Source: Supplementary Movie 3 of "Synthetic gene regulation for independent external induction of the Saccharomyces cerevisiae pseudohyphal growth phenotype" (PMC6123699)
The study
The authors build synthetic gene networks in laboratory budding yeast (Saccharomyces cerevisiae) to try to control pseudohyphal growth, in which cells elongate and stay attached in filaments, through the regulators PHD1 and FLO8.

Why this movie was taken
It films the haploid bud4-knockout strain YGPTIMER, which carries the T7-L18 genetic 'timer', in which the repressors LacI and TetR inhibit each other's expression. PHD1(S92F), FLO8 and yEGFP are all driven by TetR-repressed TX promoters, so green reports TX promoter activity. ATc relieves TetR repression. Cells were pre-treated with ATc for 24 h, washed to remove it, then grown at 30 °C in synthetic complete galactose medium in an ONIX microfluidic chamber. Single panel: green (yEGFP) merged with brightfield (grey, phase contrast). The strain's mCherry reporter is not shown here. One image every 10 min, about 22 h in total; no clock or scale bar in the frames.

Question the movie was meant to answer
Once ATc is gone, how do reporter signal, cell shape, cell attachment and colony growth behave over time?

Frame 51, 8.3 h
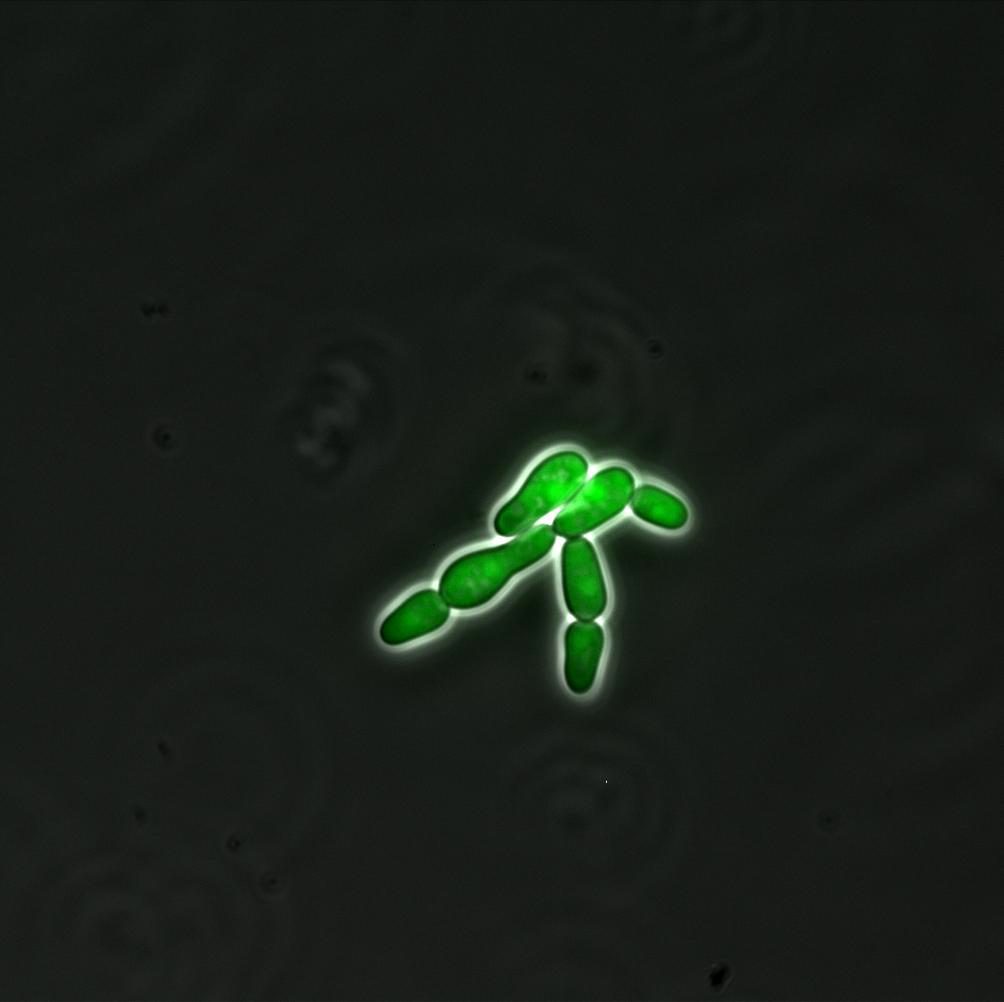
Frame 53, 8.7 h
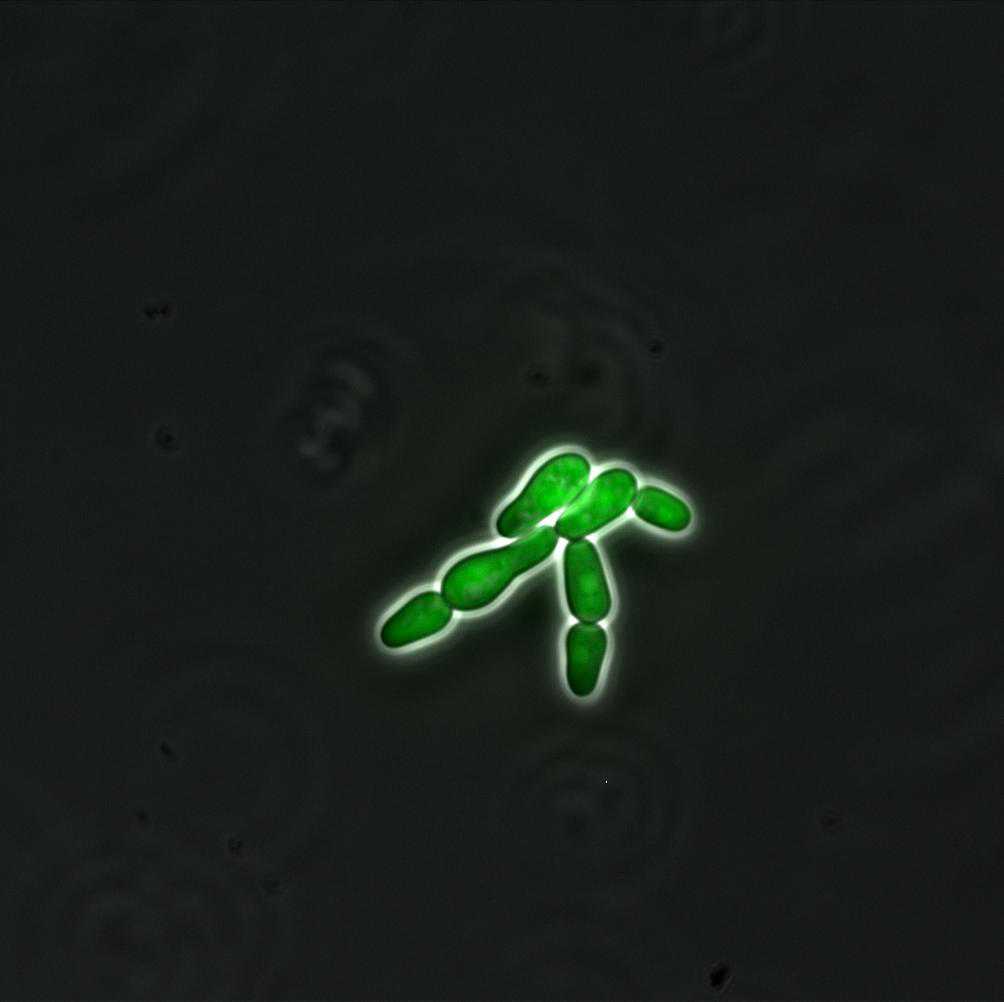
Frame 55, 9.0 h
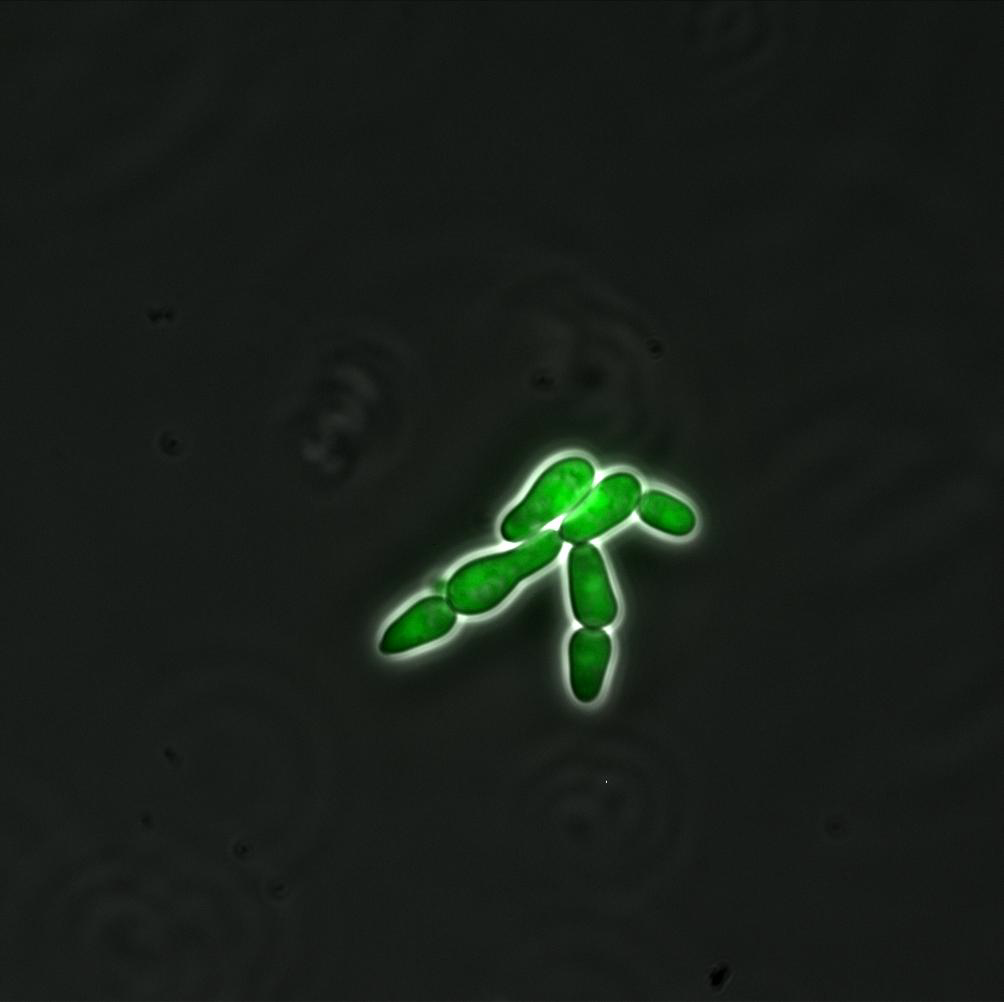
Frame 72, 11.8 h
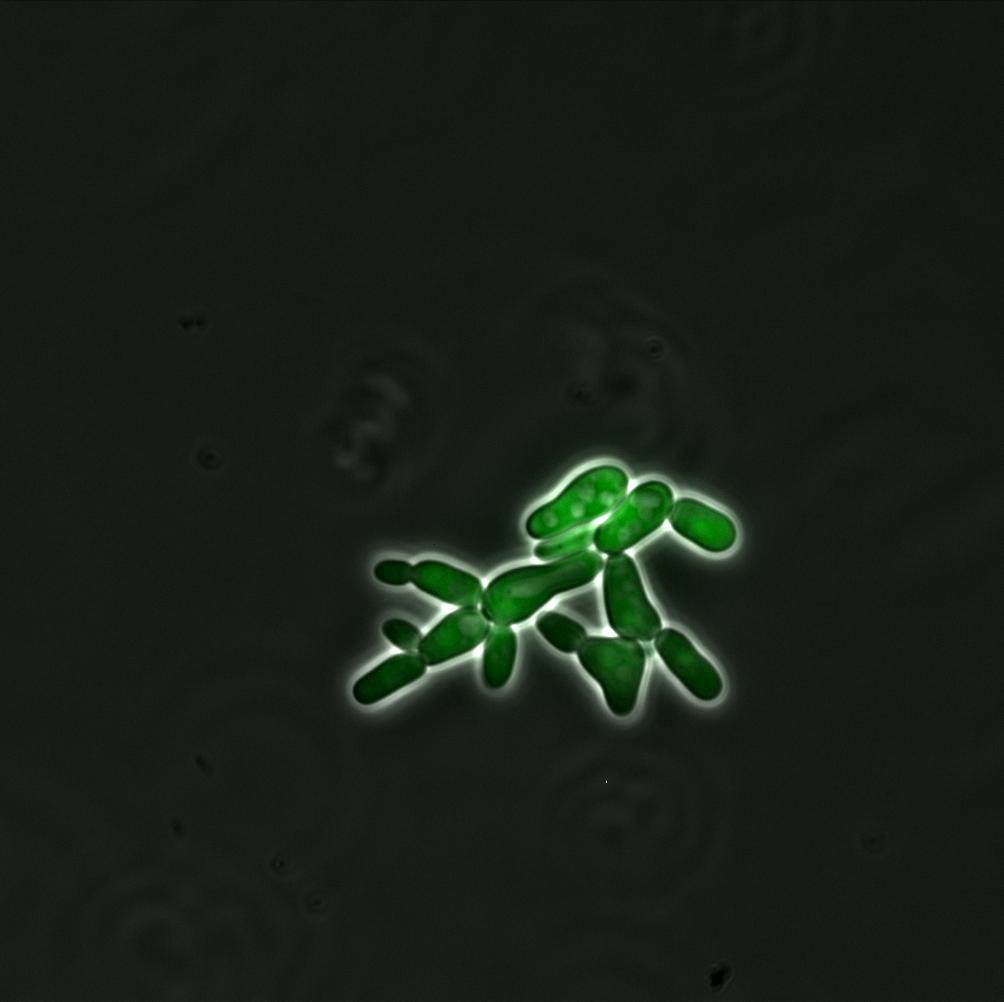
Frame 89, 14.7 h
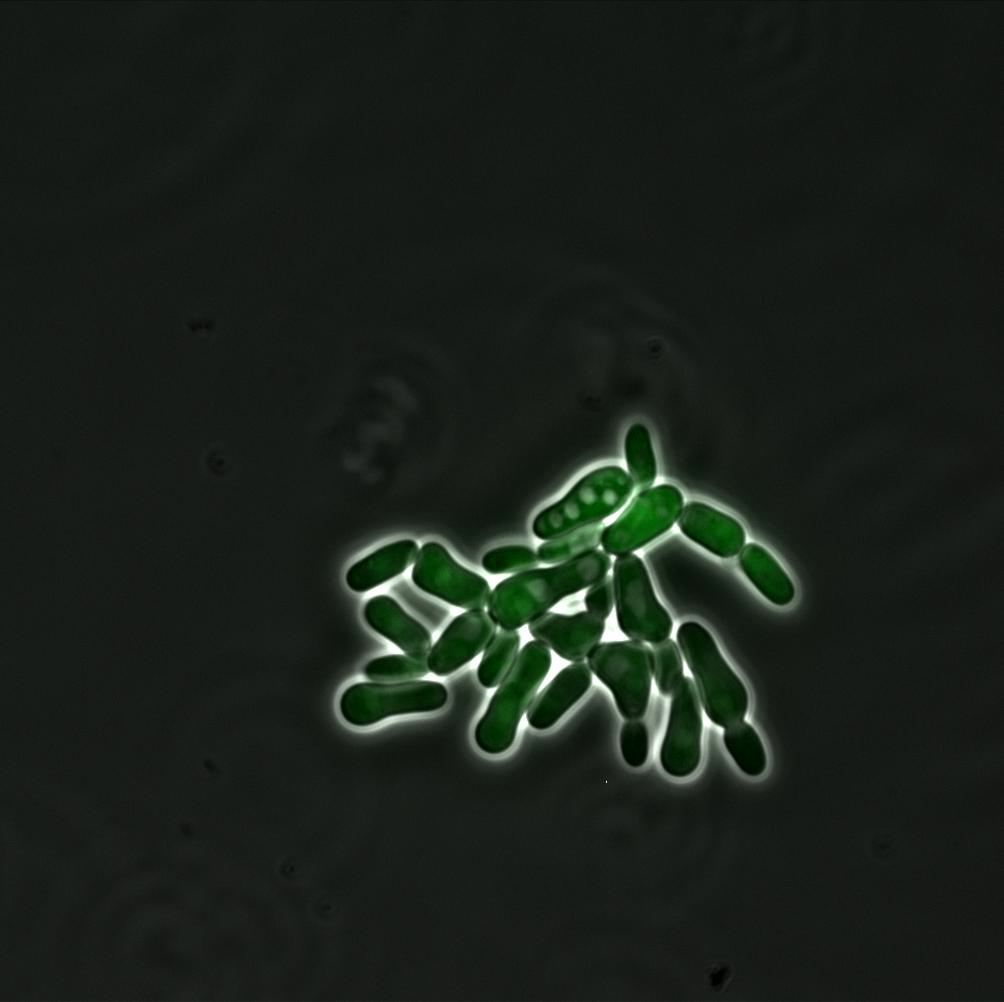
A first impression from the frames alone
The club-then-bud programme recurs in descendants many hours after washout, mainly in daughters. The lower-left daughter emerges near 9.2 h but shows its own tip bud only near 15.5 h, and the lower-right one emerges by 10 h and buds near 14.2 h. Both become very long, with a swollen distal end, before budding, while their parents keep rebudding. This resembles the founders' delay, so wash shock alone cannot explain it. In classical pseudohyphal growth, mother and daughter tend to bud nearly together because daughters are born large; here filament-like shape seems to coexist with strong daughter delay. The circuit may reproduce elongation without the usual cell-cycle symmetry.

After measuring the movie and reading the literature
Some filament daughters swell long before budding
In one yeast colony leaving an artificially switched-on filament state, 6 of 10 daughter cells born between about 9 and 13 hours waited 4 to 7 hours before their first bud, several growing into long clubs, while the other four, and two earlier daughters, waited 2 to 3 hours.

Yeast daughters usually wait longer than mothers before budding. In pseudohyphal growth that difference is said to vanish: the mother waits while the daughter elongates, and both bud together. The source paper reports the waiting for another induced strain and cites the synchrony. The first reader saw outer daughters of the timer strain become long clubs and bud only hours later.

First, what is missing. No second timer colony, never-induced control, nuclear marker or mutant exists here, so no cause was tested. Movie 4 is the same colony; Movies 1 and 2 are other strains at low magnification, and in Movie 2 one filament looked nearly synchronous and one daughter looked delayed.

The two cells are real. The lower-left one emerges at frame 56 and buds at 95 (6.5 h); the lower-right one emerges at 61 and buds at 86 (4.2 h). Both lengthen and widen at the far end while unbudded, and their parents rebud at 69 and 73, so this is probably a wait after division. Of ten daughters born at frames 56-78, six waited 25 frames or more and four waited 17-18. First intervals have median 4.4 h and later ones 2.2 h (14 and 15 intervals); without the founders' two daughters the first median is 3.6 h. Some crowded buds have uncertain parents.

Much speaks against a general programme. The club founder's first two daughters took 13 frames and budded almost with their mother (frames 55-56 and 67-69), the classical synchrony. Two of 15 mother intervals were also long. One daughter clubbed within 18 frames. Two of three later-born daughters followed were quick again. Nor does one size threshold fit: four delayed cells reached about 3500-4700 px area, against 2400-2600 for the quick ones.

Birth 9-13 h after washing excludes wash shock alone. The most ordinary account is the known daughter-specific delay (PMC2756959), stretched by galactose growth and the forced filament state; that it lies in G1 is inferred. Redder families waited less (rho -0.71, p=0.03), but these are nine cells from three families, chosen after looking; GFP showed nothing, and red level at budding varied.

Fig. 6c numbers these cells but gives no bud times or club shapes. I judge the observation of the two cells confirmed, the broader reading partly supported, and the result a new case of a known kind, from one colony.

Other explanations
1. Lineage-dependent timer state sets the wait (about 15%). For: in nine daughters born at frames 56-78, higher mCherry at frame 84 goes with a shorter interval (rho -0.71, p=0.03); D family 17-25 frames, C family 28-41, R1 39. Against: three families, not nine independent points; post hoc; GFP shows nothing (rho 0.34, p=0.37); no common red level at budding (C1a about 11, D3 about 31); C1 and C2 were greener and low in red, yet quick.
2. Stress from imaging, overexpression or reporter load (about 15%). For: founders delayed, founder A vacuolated and never seen to bud. Against: C and C1 cycle every 12-14 frames meanwhile. Untested: no unilluminated control.
3. Mis-tracing or hidden buds explains the pattern (about 10%; under 5% for the two named cells, which lie at the edge and were followed finely; more for crowded cells).
4. Classical G2 delay during the wait (under 5%): it predicts a waiting mother with a joined bud; here C1 rebuds and C1a is free.
5. Wash shock alone (under 3%): the cells were born 9-13 h after washing.

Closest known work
Nearest: PMC2756959 (passages opened): daughters delay Start beyond size, through Ace2/Ash1 and CLN3, most visibly in slow-growth medium. Same: daughter-biased delay before budding. Differs: not filamentous, no clubs, no timer. Left as new: only that such waits, with clubbed overgrowth, occur in part of an artificially induced filament colony alongside synchronous cells.
PMC4671653 (passages opened): haploid elm1 fus3 pseudohyphae commonly bud on mother and daughter together; wild type does not. Same: synchrony as in C/C1/C2. Differs: mutants; delayed daughters not described in the passages read.
PMC2291192 (passages opened): loss of G1 cyclins and septins alters early growth, with large unbudded cells. Differs: mutants, no pedigree.
PMC6123699: source, opened. Kron et al. is cited there, not found by search, not opened. PMC9157148 (EGFP overexpression elongates cells): abstract only.

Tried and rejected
Swapped identity or hidden buds for the two named cells: not supported by fine-step sheets. Uniform daughter delay: rejected by C1, C2 and 4 of 10 later daughters. Daughter-only delay: rejected by 2 of 15 mother intervals. Club shape as a sign of a long wait: D3 clubs within 18 frames. One size threshold: C1a, C3, D2, C2a exceed the C1 and C2 budding size. One mCherry level at budding: rejected. GFP against wait: no relation. The first watershed leaked; the second, with another threshold, also leaked for some cells (e.g. C1b at frame 107), and those values were discarded. Movies 1 and 2 could not be scored reliably.

